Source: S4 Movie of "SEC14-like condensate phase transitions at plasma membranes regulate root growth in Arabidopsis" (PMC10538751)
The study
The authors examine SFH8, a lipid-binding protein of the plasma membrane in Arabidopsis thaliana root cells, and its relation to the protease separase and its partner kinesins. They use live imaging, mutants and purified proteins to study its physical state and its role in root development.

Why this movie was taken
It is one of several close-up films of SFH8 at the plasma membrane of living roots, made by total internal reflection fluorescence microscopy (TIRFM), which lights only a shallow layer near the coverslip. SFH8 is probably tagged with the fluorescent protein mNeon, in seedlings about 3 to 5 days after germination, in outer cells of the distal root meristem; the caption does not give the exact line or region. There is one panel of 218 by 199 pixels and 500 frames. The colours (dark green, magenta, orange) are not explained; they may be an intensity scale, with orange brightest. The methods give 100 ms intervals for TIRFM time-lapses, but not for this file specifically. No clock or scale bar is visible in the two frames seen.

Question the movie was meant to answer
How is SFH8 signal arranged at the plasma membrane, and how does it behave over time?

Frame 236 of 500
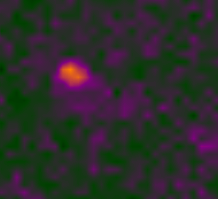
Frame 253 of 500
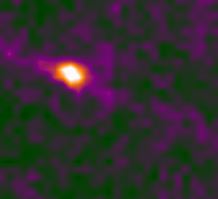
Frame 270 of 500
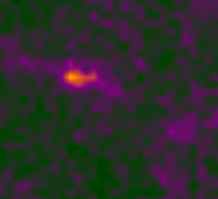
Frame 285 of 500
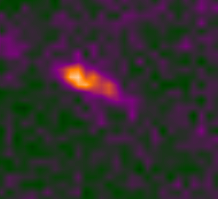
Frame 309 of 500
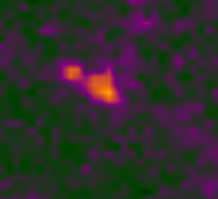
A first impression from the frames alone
A directional spread from an overloaded main site passes SFH8 dominance to the neighbour. Seen in frames: the main site becomes exceptionally bright at 253, its edge bulges toward the neighbour at 257, a tail fills the gap at 271-286, a beaded chain is present at 300, and the neighbour is larger than the main site at 309. The order is build-up, outward advance, then handover, with opposite intensity trends at the two sites, which uniform bleaching or field-wide focus drift cannot produce. Inference: SFH8 may overflow or diffuse along a line, or be carried along it, perhaps with kinesin involvement. Progressive membrane tilt remains a real alternative.

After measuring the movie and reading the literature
Brightness shifts between neighbouring beads of a membrane protein
Once in one short film of a root-cell membrane, a very bright spot of the lipid-binding protein SFH8 dims while the gap beside it and then the next spot brighten over about 50 frames; the film cannot show whether any protein moved between them.

What the test cannot give comes first: no film here can show whether SFH8 molecules moved from one bead to the next. That needs photoconversion and an inert membrane marker. The event is also single: 1 event, 1 pair of beads, 1 film.

SFH8 appears as bright beads along a line that barely moves. With the colour scale turned back into intensity, the reported handover is there. The main bead peaks around frames 251-260; the gap brightens; then the neighbour climbs from 27 to 76 units as the main bead falls from 121 to 74. Background is steady. Over the whole film such an opposite swing is rare in phase-randomised traces (p=0.008, repeat 0.011). But that test includes the event itself. With it removed, the early and late parts show nothing unusual (p=0.32 and 0.91), and the two beads are uncorrelated overall. So one event stands out; a habit of exchange does not.

Uniform focus loss does not explain it. The film contains a real one at frames 190-199, when both beads blur and dim together. In the event they go opposite ways and the main bead keeps its width. A local tilt could still do this.

The word spread is stronger than the data. The gap brightens first, but the neighbour segment then rises almost together. Simulated transport or extension gives a clear outward delay; the measured delay changes sign with the fit window. A fast front is not excluded.

The signal budget cuts both ways. Start to end it nearly balances (5026 to 5148), but the main bead drops before the neighbour rises, and the neighbour rises while the main bead holds. By frame 357 the net is down 804. The neighbour was present from the start, and its gain fades by about frame 390.

Of three other films opened, none shows a fixed-string handover; S1 cannot test it. S3 spots shift relative brightness as strongly far apart as near, a weak comparison.

The source paper calls this film immobile patches on short filaments, and reports fusion, fission and variable dwell. Its review file shows a cluster track with a directional part, and S5 Fig shows tubulation and fission of cytoplasmic puncta. None describes this handover.

I put separate bead changes at 40%, redistribution at 35%, local tilt at 20%, display artefact at 5%. Kinesin transport has no direct support.

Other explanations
1. Redistribution or fission from the main bead into gap and neighbour, about 35%. For: gap-then-neighbour order, near-zero-sum start to end, p=0.008 and main-first lag p=0.028, paper scores fusion and fission of clusters. Against: step budget mismatch, net -804 to frame 357, no resolved front, one event, not present outside it, lag before frame 236 does not repeat (best lag -58), high FRAP immobile fraction in distal regions (local exchange still possible).

2. Local tilt or depth change in the evanescent field, about 20%. For: real focus loss at 190-199; neighbour width narrows from about 11.8 to 8.5-9 px as it brightens, though dim-state widths are noisy. Against: in that focus loss both sites fall together; main width holds at 8.1-8.7 px through frame 308 while its amplitude falls 151 to 86; fast main-neighbour correlation 0.08. Not excluded: no inert marker.

3. Display or bleach-correction artefact, about 5%. Fiji bleach correction was used, but the frame spread falls 15 to 11 uncorrected at 190-199, so per-frame histogram matching of this crop is unlikely.

4. Kinesin transport: within rival 1, no direct evidence. No moving packet is resolved and no KIN7.3 channel exists here.

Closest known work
PMC10538751 (opened, source) is nearest: same protein, same film; reports beads on a string, cluster fusion and fission, variable dwell. Left as new: one 50-frame opposite brightness shift between two fixed beads, cause unknown.

PMC6601011 (opened at selected passages): constrained mobility of plant membrane clusters by TIRF; no bead-to-bead exchange in passages read.

Search openings only, not opened: PMC9127874, PMC5383397 (plant nanodomain dynamics), PMC13627768 (mitochondrial pearling), PMC13643503 (reverse ripening of condensates), PMC6959270, PMC10284871 (TPX2 condensates on microtubules).

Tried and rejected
Linear versus square-root edge growth: thresholded front jumps (42, 26, 22, 43, 38, 33, 39, 49, 64 px), law unreadable. Half-rise slope: sign depends on window, no inward or outward front claimed. Main fall versus neighbour rise timing: P=0.63, unresolved. Main-first lag before frame 236: not repeated. Opposite swings outside the event: not unusual. Reverse shift (neighbour to main): 932, p=0.19, not significant. S3 adjacency test: no effect, weak. Per-crop histogram matching: unlikely.

